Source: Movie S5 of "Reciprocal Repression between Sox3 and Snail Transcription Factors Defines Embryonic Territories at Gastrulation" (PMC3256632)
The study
The authors electroporate early chick embryos with DNA that changes the activity of Sox3 or Snail2, grow the embryos in culture, and follow cell behaviour near the primitive streak, the midline structure where some cells of the outer layer (epiblast) normally move inside.

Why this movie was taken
It is the Sox3 overexpression case in a set that includes a GFP-only control and other Snail2 and Sox3 constructs. The left side of the epiblast was electroporated at stage HH2 with GFP plus full-length Sox3; the right side was not targeted. Green is GFP, marking electroporated cells; it does not report Sox3 level directly. Single panel, live confocal fluorescence at 38°C, starting 6 h after electroporation (stage HH3+), stated as one image every 10 min for 8 h. The file has more distinct frames than that implies, so time per frame is uncertain. No clock, scale bar or labels are visible in the first and last frames, and the streak is not marked.

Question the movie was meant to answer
How do epiblast cells given extra Sox3 behave in relation to the primitive streak?

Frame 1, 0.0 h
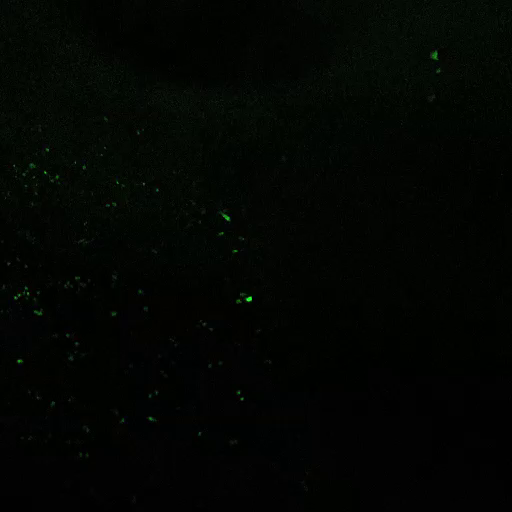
The chick epiblast at HH3+ is an epithelium whose cells stream toward the midline primitive streak. There, in normal embryos, cells break down their basement membrane, undergo an epithelial-to-mesenchymal transition, move inside and become mesoderm or endoderm; those that stay out form ectoderm, including neural tissue. From other work, Snail2 is expressed in mesendoderm and Sox3 is characteristic of ectoderm (PMC7511600). Whether Snail2 itself drives ingression in the chick is disputed: one study found it neither required nor sufficient (PMC4838233). The experiment forces Sox3 on one side and asks whether those cells still reach the streak, enter it, and reappear as migrating mesoderm, or remain in the epiblast.

Six hours after electroporation, the targeted cells are already making GFP. They form a sparse mosaic of single cells, pairs and small clusters, some probably recent sisters, among unlabelled neighbours. Nearly all lie on the electroporated side, and their medial limit is a loose line of cells, including some of the brightest. The streak probably runs near or beyond that limit, but it is unmarked. The other side is almost empty apart from a few cells far from the main group, perhaps stray targeting, so later crossing should be recognizable. Brightness varies between cells but does not measure Sox3, and one frame cannot show whether any cell is moving or has ingressed.

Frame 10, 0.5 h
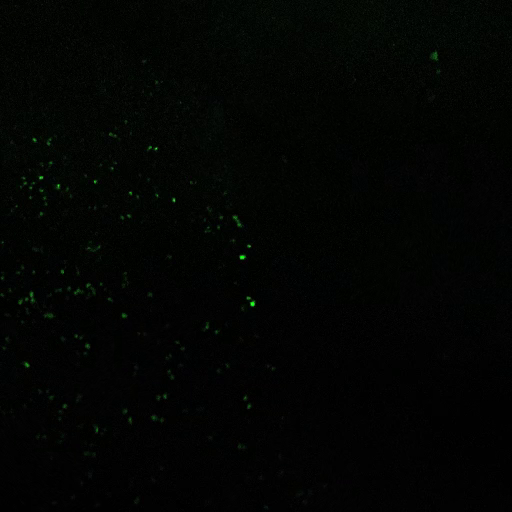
The electroporated epiblast is being carried medially as a sheet, but so far only slightly. Lateral and intermediate cells have shifted toward the presumed midline by about one and a half cell diameters; cells at the medial limit have moved about one medially and one posteriorly. The stray cells on the other side stayed in place, which argues against drift of the whole embryo. Such a shared shift fits epithelial cells moving with their neighbours toward the streak, so extra Sox3 does not visibly stop this early movement. The interval holds only one new image, so it gives a displacement but no pace.

More GFP-positive cells are now visible, especially anteriorly and laterally. GFP is probably still accumulating, but the background haze fell at the same time, so clearer focus could account for much of the gain, and it cannot be read as proliferation. The medial line of bright cells persists, with no cell clearly passing beyond it to the other side. Ingression remains undecided, because the streak is unmarked and depth is not resolved.

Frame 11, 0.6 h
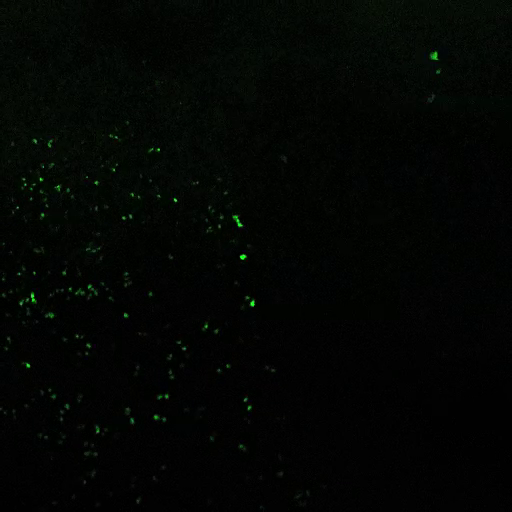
The electroporated epiblast does not measurably rearrange over this interval. Lateral and intermediate cells shift medially by about a fifth of a cell diameter or less, the bright medial cells by less still, and the strays on the other side not at all. Differences this small cannot show that the leading cells are held back while the tissue behind creeps on. The stillness is more likely a short gap between two exposures than a real pause, since every part of the tissue is equally quiet.

Neighbours keep their relative positions: the same pairs, the lateral cluster and the elongated medial group are all recognizable, as expected of cells still joined in an epithelium. No labelled cell clearly leaves the group, crosses the medial limit or vanishes. Labelled cells everywhere look brighter, and the distant strays gain proportionally at least as much as the electroporated sheet, so this is mainly a signal or focus change, not a sudden rise in GFP or any measure of Sox3.

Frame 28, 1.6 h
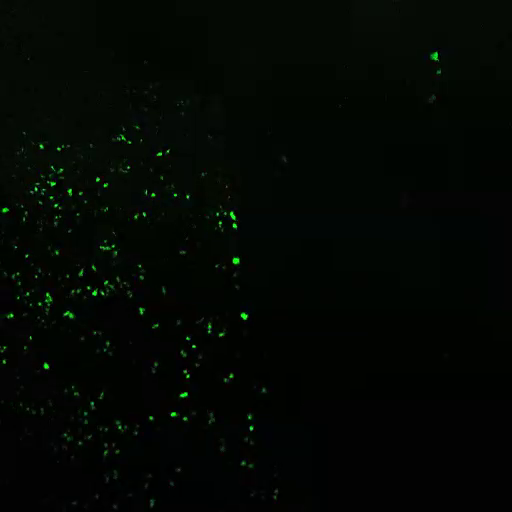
The electroporated epiblast is now clearly converging on the presumed midline and lengthening along it. Lateral and intermediate cells have moved medially by about two to four cell diameters with their local pattern intact, and bright cells are entering at the lateral margin, so extra Sox3 does not stop this sheet-like flow.

Cells at the medial limit behave differently. The anterior ones hold their level, while bright ones farther back slip posteriorly by up to two diameters or more and slightly away from the midline, so they space out along the axis as the flow behind closes on them. The strays opposite stay put, so the embryo is not simply shifting. This fits convergence and extension around an elongating streak. The slight lateral retreat could be tissue deformation, failure to enter, or outward movement after ingression; without depth, these remain open. No labelled cell clearly crosses over.

The elongated medial group has become two separate cells. Clearer signal still contributes to the rising cell count. Cells across the sheet and the strays' background pause together because each image is held for several frames, so these pauses are not stalled migration.

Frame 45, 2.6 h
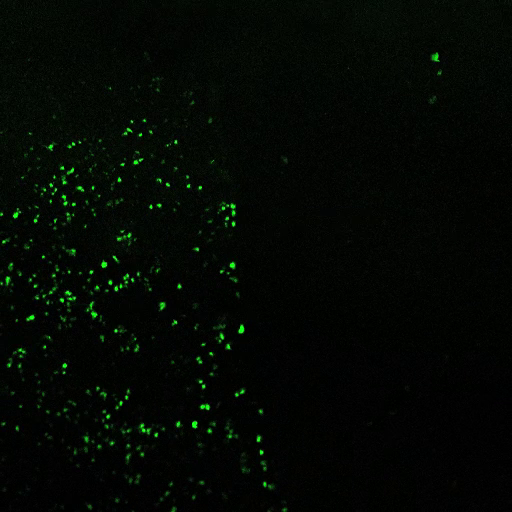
The electroporated epiblast keeps converging toward the presumed midline while extending along it. Lateral and intermediate cells have advanced roughly three cell diameters medially, with the anterior ones drifting forward and the posterior ones backward. The foremost bright medial pair and the bright cell behind it have moved farther apart, and the latter is now elongated along the axis. This diverging pattern strengthens the convergent-extension reading, probably through neighbour exchange; the strays opposite barely move.

Incoming cells slow near the medial limit and narrow the gap to it. Mid-axis cells there slip posteriorly and slightly laterally, but labelled cells farther posterior still move medially, so the earlier slight retreat is not shared along the whole boundary. No labelled cell clearly crosses or disappears. Sox3-electroporated cells may be collecting beside the streak without entering, but the unmarked streak and unresolved depth leave this unproven.

At the anterior medial limit, one elongated bright profile now appears as two cells, either by division or by separation of touching neighbours.

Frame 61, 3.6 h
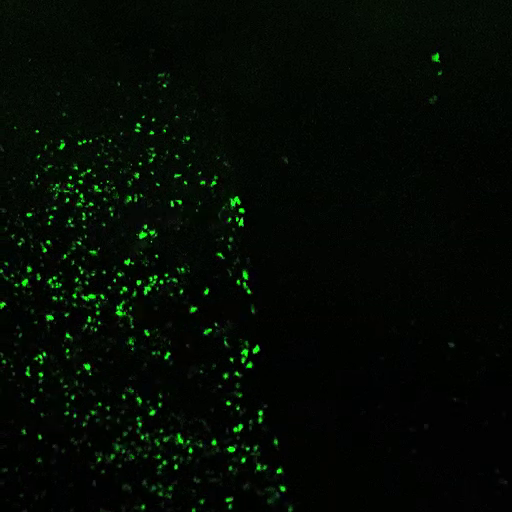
The electroporated epiblast keeps converging, and its medial limit now advances too. Lateral and intermediate cells travel roughly two to five diameters toward the presumed midline. Most bright medial cells follow by about one to three, mainly in the second half. Their earlier lateral shift was therefore temporary and is weak evidence for exclusion from the streak.

Extension continues alongside. The anterior medial cluster edges forward while the posterior boundary cells slide back by five or six diameters, lengthening the labelled border by roughly a sixth. Incoming cells still gain on those ahead, crowding into a narrower band, as expected if the sheet is narrowing and its cells are exchanging neighbours.

The border stays sharp, with no labelled cell clearly crossing it. Opposite, far from the border, a few faint cells travel away from the midline, one by about six or seven diameters, at roughly twice the pace of the sheet and on their own courses. That is unlike converging epiblast and suits loose cells migrating beneath it, possibly ingressed mesoderm, though where they entered is not seen. Most Sox3-electroporated cells probably remain beside the streak. Rising cell numbers could reflect convergence, GFP accumulation or division.

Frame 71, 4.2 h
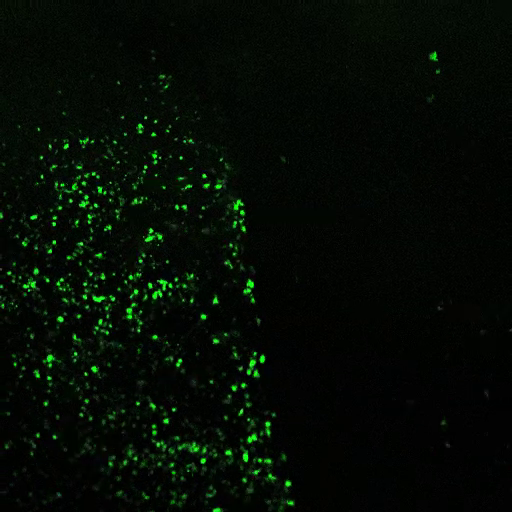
The electroporated epiblast keeps converging and extending. Lateral and intermediate cells advance about one to two diameters medially, with some posterior cells just behind the border advancing nearly three. The border cells gain about half to one and a half, so the labelled band keeps compressing against them. Along the border, the anterior cluster barely moves, whereas cells slide backward progressively farther toward the posterior, by up to two or three diameters. This graded stretch fits elongation of the tissue beside the streak. The movement falls in two similar steps, one per new image.

Opposite, at least four faint cells move away from the midline by about five diameters, two to three times as far as the sheet converges in the same time, while the bright anterior strays stay in place. Several cells keeping this fast outward course, each in its own direction, fit ingressed mesoderm migrating away better than drifting debris. Their origin is unknown: they come into view well beyond the border, and no cell visibly leaves it to join them. Most Sox3-electroporated cells still appear to gather beside the midline, but ingression at depth is not excluded.

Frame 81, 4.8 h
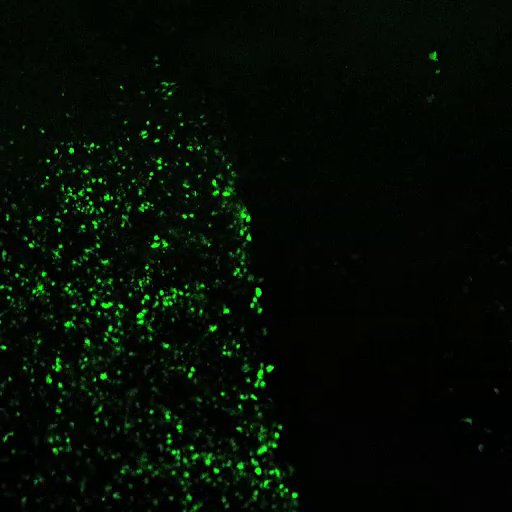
The electroporated epiblast now moves mostly as a block, medially and toward the posterior. Lateral, intermediate and border cells all advance about one to two diameters toward the midline, so the sheet compresses against its border less than before, although some intermediate and posterior cells still gain on it. Even the anterior cells, which earlier held or edged forward, now slide back by about one diameter and the border cells by about two, so the border barely lengthens. The bright strays opposite stay fixed, so this is tissue flow on one side. The sheet and the opposite signals pause and jump together, again pointing to repeated frames.

Opposite, two faint posterior signals travel another four to six diameters away from the midline, and fainter ones now lie nearer to it. Their persistent outward course strengthens the case for ingressed, migrating mesoderm over random debris, though their origin remains unseen. If they came from this side, a few Sox3-electroporated cells have passed through the streak, while most remain behind a sharp border that no labelled cell visibly crosses.

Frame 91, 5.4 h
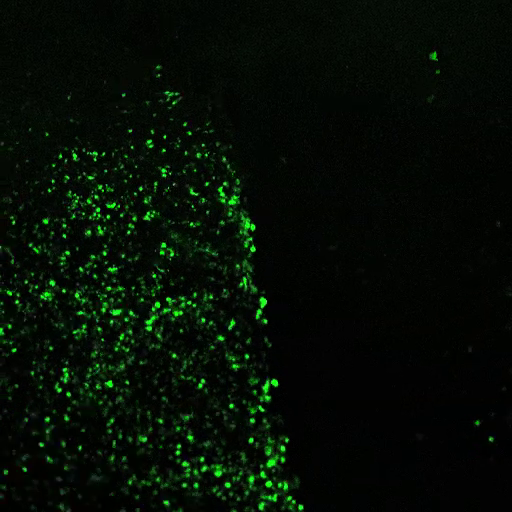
The Sox3-electroporated epiblast is still flowing medially, but posterior movement now dominates beside the presumed midline. Border cells slide back about one and a half to two and a half diameters while advancing only about one medially. Intermediate cells advance about one and a half, so they still gain slightly on the border. The anterior cells also slip posteriorly by about one and a half, so the border barely lengthens, and the sheet mostly translates rather than extends. Some mid-border cells look more drawn out along the axis, as if sheared or squeezed as the tissue converges, although overlapping neighbours could look the same.

Opposite, the posterior signals move farther from the midline, by roughly one and a half to four diameters, while the anterior strays stay fixed. This again suits migrating mesoderm. Two became brighter and more compact, which may reflect focal depth. Still no labelled cell visibly crosses the border, so the Sox3-electroporated population as a whole reaches the streak's vicinity but apparently remains beside it.

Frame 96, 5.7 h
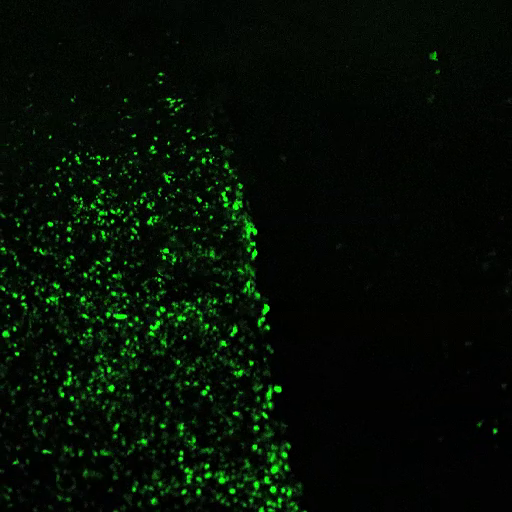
The Sox3-electroporated epiblast keeps sliding mostly posteriorly, as a nearly coherent sheet. Anterior, border and many intermediate cells shift back by about one diameter and medially by only about half. Lateral cells advance slightly more medially, so crowding toward the border is slight, and the border does not measurably lengthen. All the movement comes in one step after a stationary stretch, again suggesting repeated frames. Some intermediate cells dim while others brighten, which could be a focus change and is not evidence of ingression.

The signals opposite move independently of this sheet. One bright posterior signal travels anteriorly and outward by nearly two diameters, its companion moves outward by less than one, and a faint one nearer the midline drifts outward by about one. With the anterior strays fixed, these differing courses fit individually migrating mesoderm better than passive tissue flow, though where these cells entered is unknown. No labelled cell visibly crosses the border, so most Sox3-electroporated cells apparently still remain beside the streak.

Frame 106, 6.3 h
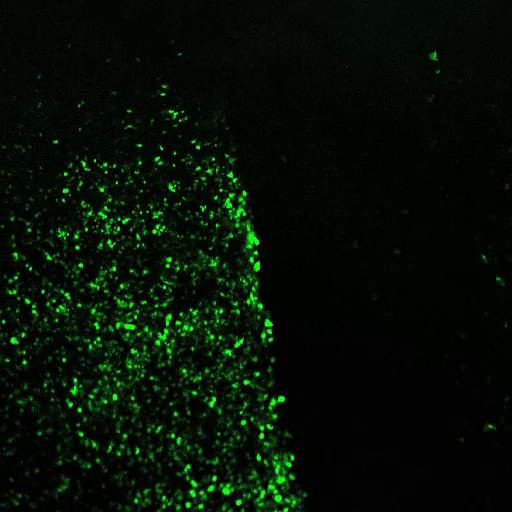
The Sox3-electroporated epiblast still slides posteriorly beside the presumed midline, but its lateral part has resumed clearer convergence. Border cells move back by about two diameters and medially by only half, whereas some lateral and intermediate cells advance about one and a half. Cells are therefore again gaining on the border, and its posterior end looks more crowded. Anterior and posterior border cells slide back by similar amounts, so the border itself does not lengthen. This fits a sheet still drawn toward the streak whose medial cells are turned along it, rather than fed into it.

Opposite, more faint signals are visible. Several nearer the midline drift outward by about one to three diameters, consistent with migrating mesoderm. Some farther out instead seem to brighten and shift slightly toward the midline, so those may be another population or layer; focus could also contribute. One of the posterior pair is no longer distinct, having overlapped its companion or faded. No labelled cell visibly crosses the border, though ingression at depth remains unresolved.

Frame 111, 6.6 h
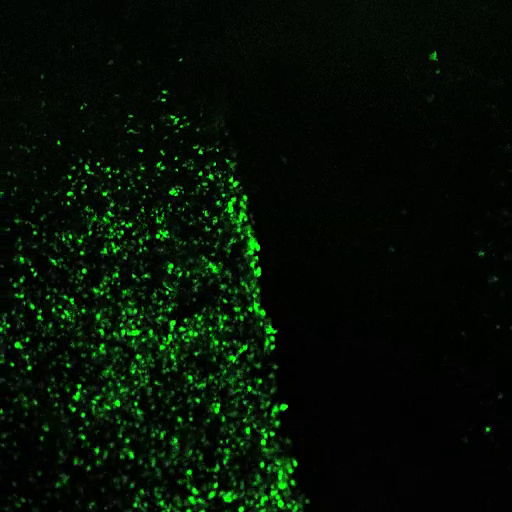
The Sox3-electroporated epiblast is still flowing, and its path bends. Cells far lateral move almost one diameter medially, those at the anterior lateral edge with almost no posterior shift, whereas border cells slide back by about one diameter and gain less than half a diameter medially. Cells therefore approach the presumed midline, then turn along it. The turn alone does not show failure to enter, because labelled cells beside the streak of the GFP-only embryo in this study also slide posteriorly. It could reflect tissue beside the streak being drawn back as the streak begins to regress, but that is a guess, since its node is unmarked.

Opposite, several lateral signals now move toward the midline, mostly by half a diameter and at most by a little over one. They include the bright posterior signal formed where two outward-moving cells met, so its outward course has ended. Another signal drifts outward, two faint ones nearer the midline fade, and the anterior strays stay fixed. The signals opposite are therefore not all outward-migrating mesoderm: some are probably stray epiblast converging on their own side, and the reversing one could be a migrating cell now carried with that tissue. No labelled cell visibly crosses the border, though ingression at depth remains unresolved.

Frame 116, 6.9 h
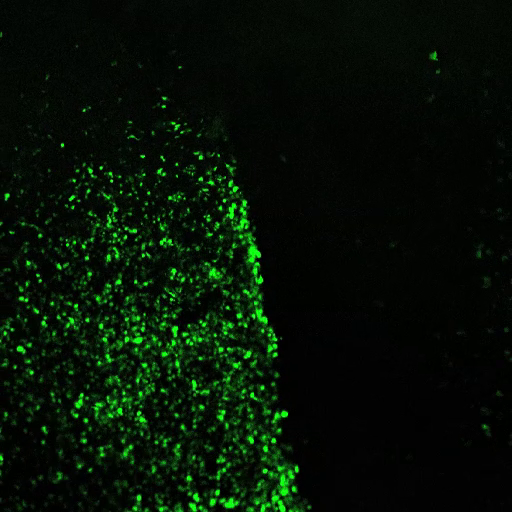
The Sox3-electroporated epiblast keeps streaming medially and then turning posteriorly along the presumed midline. Far lateral cells gain up to one diameter toward the midline, and fresh labelled cells enter at the lateral edge, whereas border cells slide back by about one diameter and gain less than half medially. Anterior and posterior border cells slip back similarly, so the border is carried along rather than stretched. Neighbours keep their pattern, as expected of a still-joined epithelium.

On the opposite side, more faint signals appear far laterally, and recognizable ones move about one diameter toward the midline while the bright anterior strays stay fixed. This favours stray epiblast converging on its own side for most of them, although focus may add to their number. One faint posterior cell, nearer the midline, instead moves outward by nearly three diameters, as the earlier outward cells did, so probable mesoderm migration on this side has not ended. A speck smaller than a cell lies just off the border, too small to count as a crossing. Most Sox3-electroporated cells still stay beside the midline; ingression at depth remains unresolved.

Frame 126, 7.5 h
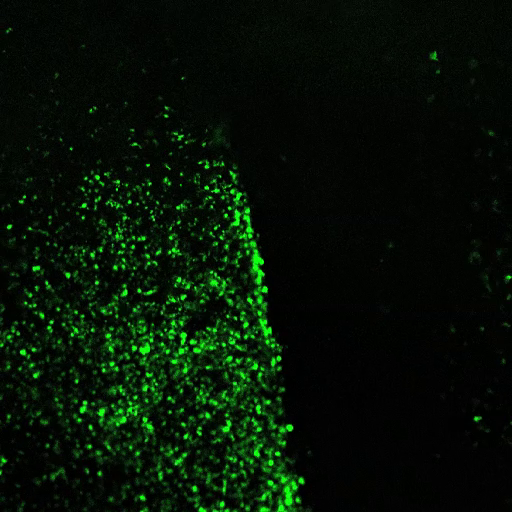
The Sox3-electroporated epiblast is still drawn medially and then turned along the presumed midline. Lateral and intermediate cells advance about one to one and a half diameters medially, with some anterolateral cells showing almost no posterior shift. Border cells gain only half to one diameter medially while sliding back by about one and a half to more than two. The posterior border slides somewhat farther than the anterior, so slight extension may have resumed as cells crowd up behind. Neighbours keep their pattern, and the movement comes in two shared steps, as before.

Opposite, more faint cells appear laterally and converge, as stray epiblast would. A brighter posterior signal moves about two diameters toward the midline and forward, but it is the one that earlier travelled outward, so its reversal does not by itself identify it as epiblast. The faint posterior cell nearer the midline keeps moving outward, by nearly five diameters, several times as far as the sheet converges, so a few ingressed, migrating cells remain likely.

The speck off the border travels backward with it, so it is probably attached rather than a migrating cell. No labelled cell visibly crosses: Sox3-electroporated cells reach the midline region but mostly accumulate beside it, with ingression at depth unresolved.

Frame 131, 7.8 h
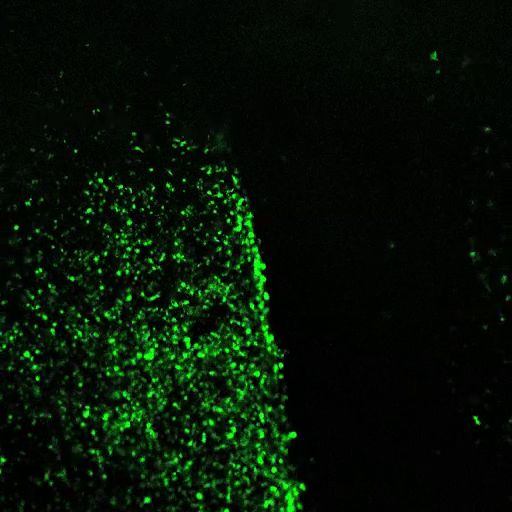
The Sox3-electroporated epiblast keeps turning from medial to posterior flow as it nears the presumed midline. Far-lateral and anterolateral cells advance up to about one diameter medially with little posterior shift, intermediate cells move about equally in both directions, and border cells slide back by about one diameter while gaining half or less medially. Anterior and posterior border cells slip back similarly, so the slight renewed extension suggested earlier does not continue. The movement comes in one step after a still period, again suggesting repeated frames.

Just beyond the border, the attached speck and a faint posterior signal both slide back with it, so neither looks like a cell migrating away. Opposite, several lateral cells shift medially by half to one diameter, favouring stray epiblast converging on its own side, while a faint signal nearer the midline stays put and adds no support for migrating mesoderm. No labelled cell visibly crosses: the Sox3-electroporated cells apparently remain beside the streak, although ingression at depth is unresolved.

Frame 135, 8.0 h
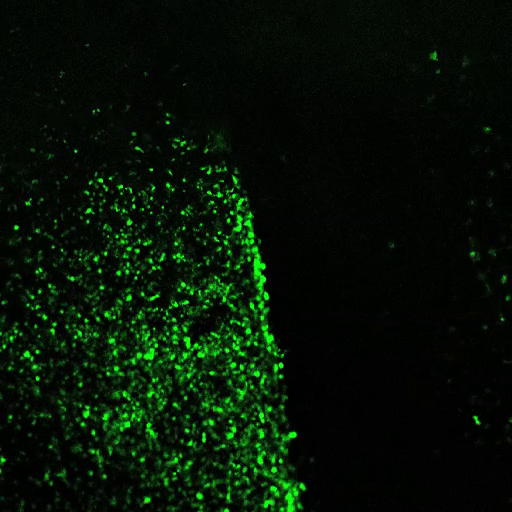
The Sox3-electroporated epiblast does not move in this last interval: border, intermediate and lateral cells, and the scattered cells opposite, all keep their positions, and only faint signals flicker. This is one image held to the end, so it says nothing about whether migration has stopped.

The movie therefore ends with the Sox3-electroporated cells crowded along a sharp, elongated border beside the presumed midline. They converged with their sheet, so extra Sox3 did not block medial movement, but no labelled cell was seen crossing that border. Of fifteen cells near the border followed from about 1.2 h, none disappeared: nine stayed beside it to the end, and six were carried posteriorly to the edge of the field. In the GFP-only embryo of this study, by contrast, labelled cells beyond the streak multiply and spread outward. This fits Sox3 hindering ingression. Opposing Snail2 is one possible mechanism, but neither Snail2 nor the basement membrane is visible here, and whether Snail2 drives chick ingression is disputed (PMC4838233). A few outward-moving signals opposite could still be ingressed cells, and cells may lie beneath the labelled sheet.

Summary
The chick epiblast normally flows as an epithelium toward the primitive streak, where cells undergo an epithelial-to-mesenchymal transition and move inside. From other work, Snail2 marks mesendoderm and Sox3 ectoderm (PMC7511600); whether Snail2 drives ingression in the chick is disputed (PMC4838233).

At 0 h, Sox3-electroporated cells formed a sparse GFP-positive mosaic on one side. By 1.6–2.6 h they were converging with their neighbours toward the presumed midline and spreading along it, as in convergent extension. From about 2.6–3.6 h the border cells advanced too, more slowly than those behind, so the labelled population grew denser. GFP accumulation, clearer focus, inflow and perhaps division all could contribute.

After about 5 h, border cells moved mainly posteriorly while lateral cells still approached: the tissue turned along the midline. From 5.4 to 8.0 h the border advanced only about two cell diameters and became a crowded line. Opposite, a few faint cells moved outward from about 2.6 to 6 h, and one more at 6.9–7.5 h; most later signals moved medially. The file holds 27 distinct images, each shown for five frames. At the stated 10 min per image they would span only about 4.3 h, so the hour labels give order, not reliable rates.

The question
Largely answered for this embryo. Sox3-electroporated cells reach the vicinity of the presumed streak, so extra Sox3 does not stop medial flow, but they collect beside it. Convergence shows between 0.0 and 2.6 h and continues to 8.0 h. Accumulation shows best at 5.4, 6.6 and 8.0 h, when cells keep arriving and no labelled cell is seen crossing the border. Of fifteen near-border cells followed from 1.2 h, none vanished.

The GFP-only embryo of the same study differs as impaired ingression predicts. Labelled cells beyond its marked streak rise from about 7 to 80 and move outward, and near the streak about a fifth of tracked movements in its later two-thirds lead away from it, against one to three in a hundred here.

This is still not proof. The streak is unmarked here, dim cells could ingress beneath the bright sheet, each condition is one embryo with uncertain timing, and the outward-moving cells opposite could be a few that entered.

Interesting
1. Incoming cells turn posteriorly at the border, most clearly from 5.4 to 7.8 h. Labelled cells beside the streak in the GFP-only embryo also slide posteriorly, so the turn is probably normal tissue flow, perhaps with an elongating or regressing streak, and not itself a sign of exclusion. The turn is well supported, its cause a guess. Tracking both kinds of embryo with a node marker would test it.

2. The border is already straight by about 5.4 h, and the band behind it fills further by 8.0 h, partly because signal brightens. Retained cells may pile up against intact midline epithelium, or Sox3 cells may sort from ingressing neighbours. Crowding is fairly certain, the mechanism unknown. Sections stained for laminin, E-cadherin, Snail2 and Sox3, plus a second label in untargeted neighbours, would separate these and show whether neighbours are retained too.

3. Signals opposite behave differently: a few travel outward two to three times faster than the sheet, many later move medially, and the bright anterior strays stay fixed. A bright posterior pair moves outward until about 6.3 h, merges, and then shifts medially, so direction alone does not identify a cell. They may include mesoderm that escaped with low Sox3, stray epiblast, and cells in another layer. Confidence is low. Depth-resolved imaging, photoconversion before crossing, and Sox3 staining would identify them.

